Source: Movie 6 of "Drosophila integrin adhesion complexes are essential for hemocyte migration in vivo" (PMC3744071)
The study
The authors film hemocytes (fly immune cells) of the dorsal patches in living Drosophila pupae, knock down adhesion-related genes by RNAi in hemocytes only, and measure how the cells move and respond to wounds.

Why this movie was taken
It compares unwounded pupae of three genotypes, side by side: left, y1 v1 control ("yv control"); middle, fermitin 1 RNAi ("Fit 1 (val 10)", Kindlin 1 homologue); right, vinculin RNAi ("Vinc (val 10)"). The hmlΔ-GAL4 driver expresses GFP (shown in grey) and the RNAi in hemocytes. Coloured dots and lines are added manual tracking marks: dots for cell centres, lines for paths; colours only separate tracks, and not every cell is tracked. Spinning disc confocal, 40x oil objective, imaged through the transparent cuticle; one frame every 2 min. Printed clocks are hours:minutes after pupa formation and differ between panels: 03:25 to 03:53 left, 03:24 to 03:52 middle, 03:03 to 03:31 right. Scale bars 10 µm.

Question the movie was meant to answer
How do hemocytes move in each of the three genotypes, and does their speed or path differ between them?

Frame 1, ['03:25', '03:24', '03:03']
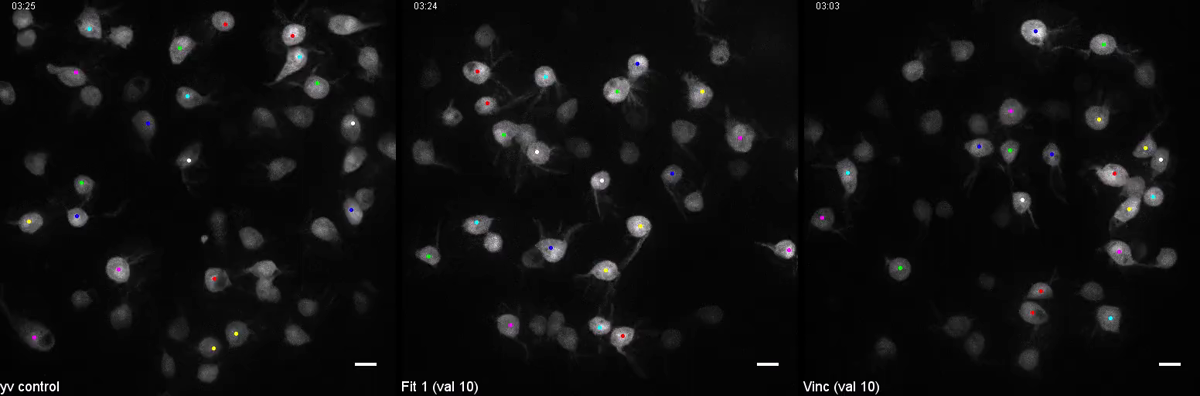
These are hemocytes, the macrophage-like blood cells of the fly, in the dorsal patches beneath the transparent cuticle of a living pupa about three hours after pupa formation. Other work shows that hemocytes become mobile around this stage, clearing debris and responding to wounds. A crawling cell extends actin-driven protrusions, and integrins can grip the matrix as a clutch, turning actin flow into traction. In other systems, kindlins help talin activate integrins, while vinculin reinforces the talin-actin link. Fermitin 1 or vinculin is knocked down in hemocytes only, so the test is whether unwounded migration needs either protein; knockdown may be partial, and Fermitin 2 could compensate.

At the outset all three genotypes have dispersed hemocytes with compact bodies about 10 µm across, some touching neighbours. Many extend thin processes, and several control cells are teardrop-shaped, which suggests polarity. Fermitin 1 RNAi cells still send out long, sometimes branched protrusions, one reaching roughly 20 µm toward a neighbour, so extension itself persists; whether these are leading arms or trailing tails cannot be told yet. Dark hollows in some cells are probably vacuoles or phagosomes. Dimmer cells may lie deeper or express less GFP. Speed and path remain unknown, and the vinculin pupa is about 20 minutes younger.

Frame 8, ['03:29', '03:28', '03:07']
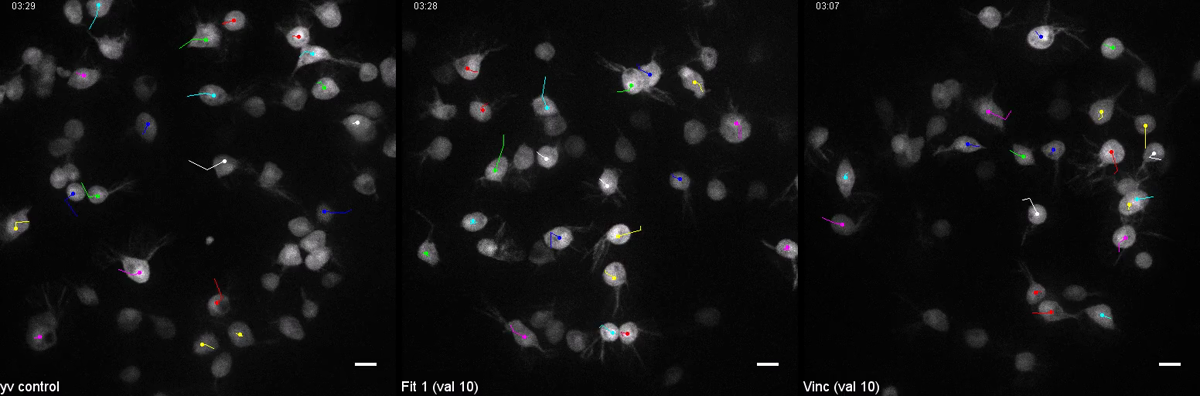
Hemocytes of all three genotypes are crawling, and their headings differ between neighbours, so this is self-driven migration rather than tissue drift. Over these four minutes the fastest tracked cells cover about 15-18 µm in the control and Fermitin 1 RNAi pupae, and about 10-14 µm with vinculin RNAi, while others in each barely shift. With so few steps, that overlap does not establish a speed difference.

The long processes now look mostly like leading arms. Fermitin 1 RNAi cells with arms extended ahead moved that way, and the cell with the roughly 20 µm arm lost it within two minutes, grew several toward another side, then moved about 10 µm in that new direction. A rounded vinculin RNAi cell likewise elongated and then crawled off. Probably, actin assembly shifts between sites and the arms that find grip set the next step, giving kinked paths. Polarity and traction thus persist in both knockdowns, through residual protein, compensation or other adhesion links.

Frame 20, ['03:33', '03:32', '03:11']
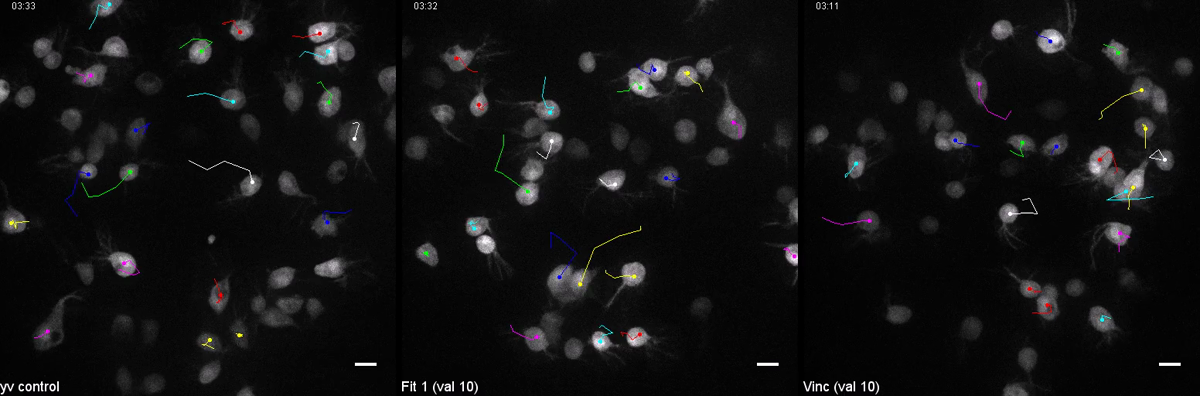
Hemocytes in all three genotypes keep migrating by bursts, pauses and turns. The Fermitin 1 RNAi cell with a fan of arms on one side travels toward that side, about 13 µm and then about 18 µm in successive two-minute steps, ending against another moving cell. Both look dimmer and blurred, so they may have moved deeper. A second Fermitin 1 RNAi cell nearly stalls, then turns and jumps about 15 µm. The fastest tracked control cells cover about 20 µm, and a vinculin RNAi cell about 22 µm, weakening the earlier hint that vinculin-depleted cells are slower.

The leading-arm reading needs qualifying: one Fermitin 1 RNAi cell with a single long process moves sideways and leaves it pointing largely backward, so some processes are probably lingering adhesions or tails. One vinculin RNAi cell moves about 14 µm away from a neighbour, then returns, so contact does not force lasting separation. Probably, shifting grip and protrusion let residual or parallel adhesion links sustain this movement.

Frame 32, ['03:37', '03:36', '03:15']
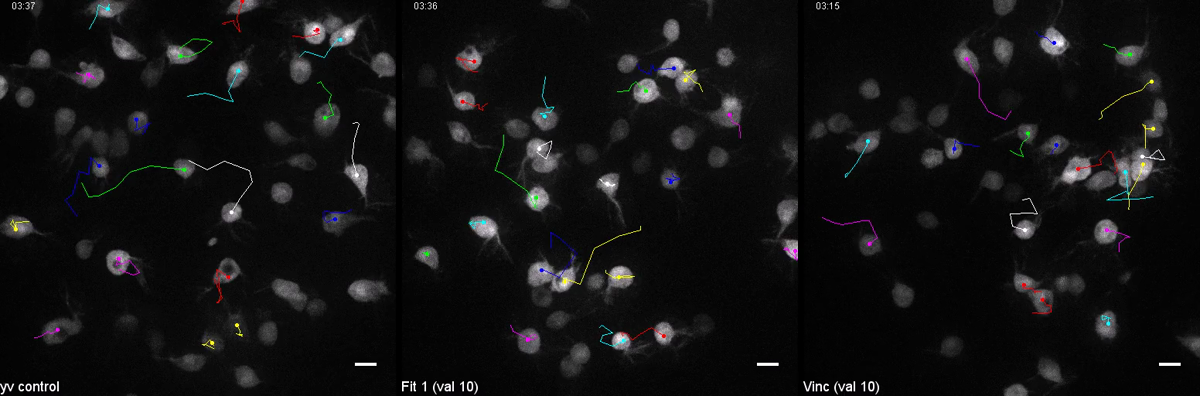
Hemocytes of all three genotypes are still crawling, but in this window the longest runs are in the control. One control cell keeps its heading and covers about 26 µm in four minutes, and another covers about 18 µm while turning little. The farthest-moving Fermitin 1 RNAi and vinculin RNAi cells manage only about 11-14 µm. That could mean the knockdown cells hold traction less persistently, but both groups made longer moves earlier, so a few fast cells cannot settle it.

The vinculin RNAi cells support the leading-arm reading. One draws a fan of fine processes into a thicker arm while its body barely moves, then shifts about 11 µm toward that side. Another moves toward its fan, then regrows processes on one flank and turns that way. Probably arms must first gain grip before contraction pulls the body, giving the pause-then-jump rhythm.

The two touching Fermitin 1 RNAi cells move about 8 µm together, then stall, while several vinculin RNAi cells crowd together, so contact does not reliably scatter them.

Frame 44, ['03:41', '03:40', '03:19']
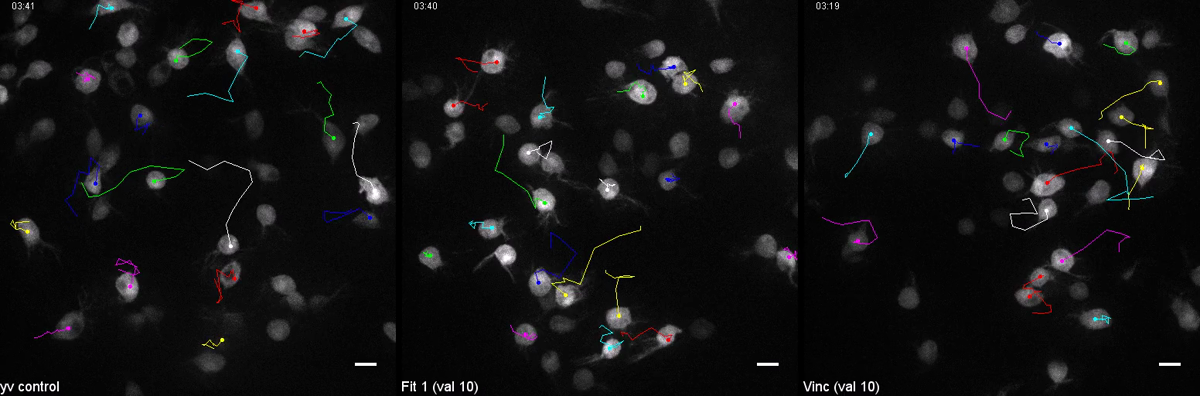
Vinculin RNAi hemocytes now make the longest runs. One leaves the crowded group and holds nearly the same heading for about 33 µm in four minutes, and another travels about 25 µm toward a touching pair. The previous hint of weaker persistence after vinculin knockdown therefore does not hold. Probably residual vinculin or parallel talin-actin links carry enough traction.

The crowd itself loosens. At least four of its cells separate, fastest in the first two minutes, while one stays put. Contact repulsion could drive this, but most leave toward the same side, so a shared cue is also possible. A nearby cell moves the opposite way, which argues against drift. The second runner elongates, reaches the pair with a thin process, then rounds up beside them.

The control cell that made a long straight run doubles back about 15 µm, so persistence is temporary there too. One Fermitin 1 RNAi cell pauses little and covers about 18 µm, mostly in the second step; its motility also persists.

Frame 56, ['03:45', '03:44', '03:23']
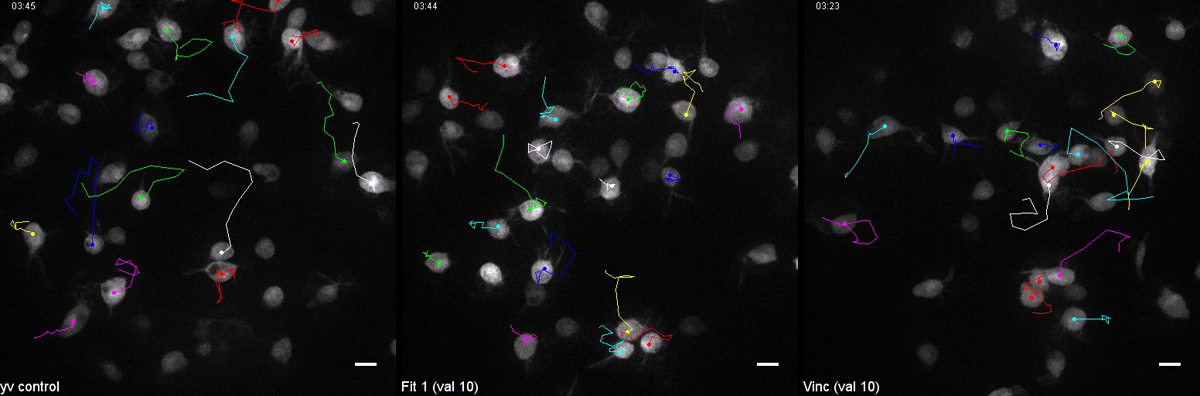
Hemocytes of all three genotypes keep crawling while meetings between neighbours end differently. Some cells stop: a control cell that had run far shifts about 5 µm up against a second cell, which flattens along the contact. A vinculin RNAi cell moves about 12 µm into another until they form one elongated mass, and three Fermitin 1 RNAi cells gather. One of these had long arms pointing toward the others and moved that way, supporting the leading-arm reading. Probably arms are blocked or lose traction at contact, but chance crowding could also explain these pauses.

Contact does not hold every cell. One Fermitin 1 RNAi cell leaves its partner and travels about 17 µm, with a process extending ahead of it. Another separates by about 10 µm, then drops from view. A control cell moves about 16 µm, and a vinculin RNAi runner turns sharply and covers about 17 µm.

Long processes span gaps of roughly 25-30 µm between cells in both knockdowns, but are lost or frayed within two minutes, suggesting brief grip or probing.

One control track jumps 30 µm in two minutes, but a cell remains near its starting point, so cell identity is uncertain.

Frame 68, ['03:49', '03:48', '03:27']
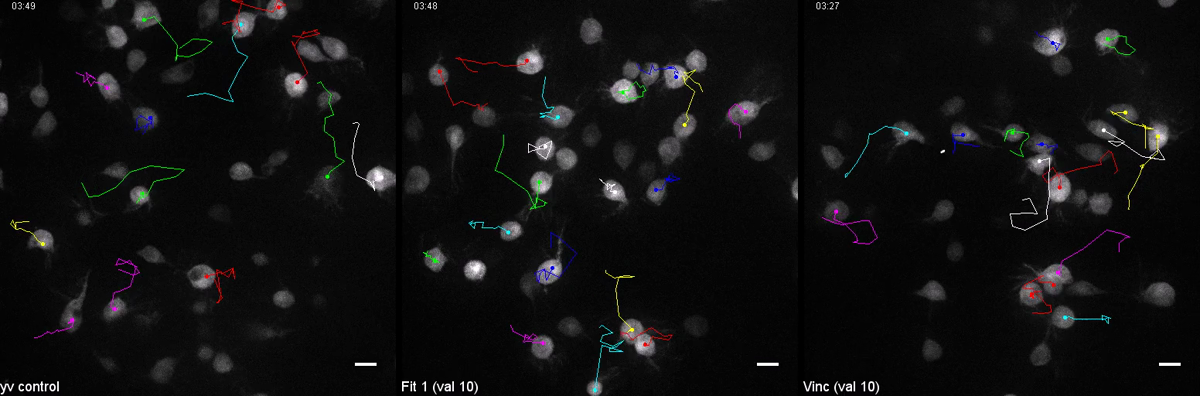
Contacts are proving temporary: hemocytes in all three genotypes break away from neighbours. One cell of the Fermitin 1 RNAi trio shifts about 10 µm with processes pointing outward, then travels about 22 µm further on that side, the longest step here. A control cell with processes directed away from its neighbours likewise moves about 16 µm that way before slowing. Both support the leading-arm reading, and the first shows that substantial traction probably remains after this knockdown.

The vinculin RNAi pair that looked like one mass resolves into two cells, one having slipped about 12 µm past the other, so they had overlapped rather than fused. The lower vinculin RNAi group stays together.

Arms do not guarantee movement: a Fermitin 1 RNAi cell keeps a roughly 20 µm arm while its body barely advances. Another moves about 9 µm, leaving faint strands behind, probably retraction fibres.

The control runner disappears from beside its hollow-bodied neighbour, probably leaving the focal plane; engulfment is not shown.

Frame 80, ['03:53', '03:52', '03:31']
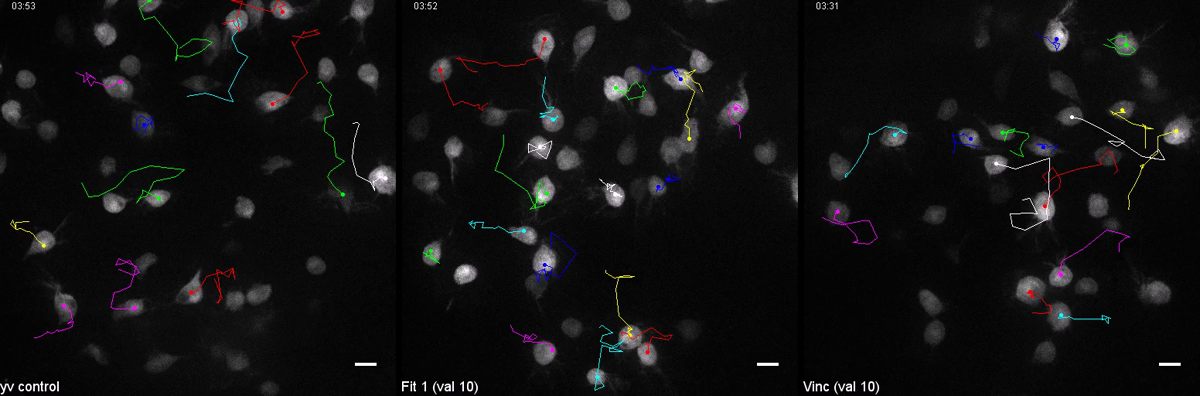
The hemocyte crowd in the vinculin RNAi pupa is breaking up again. One cell travels about 21 µm, at 9-12 µm per step, while a neighbour moves about 11 µm on a diverging course with fine processes fanning ahead of it. Two cells beyond them also separate. These headings diverge, which weakens the shared-cue idea and better fits contact repulsion or independent crawling. The lower group largely stays put, so contact alone does not set the outcome.

The farthest-moving control and Fermitin 1 RNAi cells cover about 15-16 µm, many others only a few. A control cell elongates as it speeds up. One Fermitin 1 RNAi cell turns sharply and leaves a tapered tail; another extends a roughly 20 µm process, then shortens it while its body shifts slightly away, so that process was not leading.

Across 28 minutes, all three genotypes run, pause and turn with widely overlapping ranges. Tracked cells average about 2.3 µm/min in the control, 1.9 with Fermitin 1 RNAi and 2.1 with vinculin RNAi. Fermitin 1 RNAi cells thus look modestly slower, perhaps because integrin grip is weaker, but neither knockdown blocks crawling. One pupa each cannot prove the difference.

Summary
Hemocytes probably crawl by coupling actin-driven protrusions to the matrix through integrins. In other systems kindlins help activate integrins, and vinculin strengthens the talin-actin link. At the start (03:25 control, 03:24 Fermitin 1 RNAi, 03:03 vinculin RNAi), dispersed cells of all three genotypes already bear long processes. Over the next eight minutes they move in varied directions by runs, pauses and turns. Many arms precede movement, but others trail or shorten without leading. The longest runs pass between genotypes: control cells travel far by 03:37, and a vinculin RNAi cell covers about 33 µm by 03:19. Around 03:45, 03:44 and 03:23 some cells stop against neighbours while others leave them, and a Fermitin 1 RNAi cell then moves about 22 µm in one step by 03:48. The vinculin RNAi crowd loosens by 03:19 and again by 03:31. Neither knockdown abolishes polarity, protrusion or crawling, but Fermitin 1 RNAi cells are on average somewhat slower than control. Residual protein, parallel adhesion links or Fermitin 2, which compensates for Fermitin 1 in the fly heart [PMC3655056], could sustain the movement that remains. Flies without vinculin are viable and fertile [PMC5201009], so a mild effect there is plausible.

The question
Partly answered. Hemocytes of all three genotypes migrate with mixed headings and at most a weak shared bias, clearest in the vinculin RNAi pupa, combining runs with sharp turns, loops and near-stationary phases. Fast steps reach roughly 8-11 µm/min in each, whereas many cells barely move. Averages differ modestly: tracked cells (about 20 per genotype) move at about 2.3 µm/min in the control, 1.9 with Fermitin 1 RNAi and 2.1 with vinculin RNAi. Following all visible cells, tracked or not, gives median speeds of about 2.0, 1.4 and 1.6 µm/min, with Fermitin 1 RNAi below control in nearly every two-minute step. Fermitin 1 RNAi therefore probably slows migration by about a fifth or more in this pupa, while the vinculin RNAi difference is smaller and less certain. Paths are similarly winding, net displacement being about 35-45% of path length in each. The tracked speeds overlap too much to separate the genotypes statistically: there is one pupa per genotype, ages differ by about 20 minutes, knockdown strength is not shown, tracking is selective, and cells leave the focal plane. The full paths at 03:53/03:52/03:31 show the overlap best. Averages over several pupae are needed.

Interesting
1. Some cells return near earlier positions. One Fermitin 1 RNAi cell strays about 17 µm and ends about 9 µm from its start, and a control runner doubles back. This could reflect local confinement, guidance along matrix or chance. The loops are clear, the cause is not. Compare longer three-dimensional tracks with random-walk simulations, with matrix labelled.

2. Contact has mixed outcomes: cells stop, overlap, slip past or separate. In embryonic hemocytes, lamella-to-lamella collisions cause repulsion, but contact with the rear of another cell, or with the lamella of a static cell, does not [PMC4398973]; a similar dependence on polarity could explain the mixture here. I am confident of the varied outcomes, not of the mechanism. Image labelled actin and microtubules at 10-second intervals, and compare turns at contacts with turns of isolated cells.

3. Long processes switch between leading, trailing and apparent probing, even after knockdown. Grip, rather than extension, may select the direction. Confidence is moderate, since two-minute sampling misses attachment. Image actin and talin together at higher speed, then locally activate Rac in one arm.

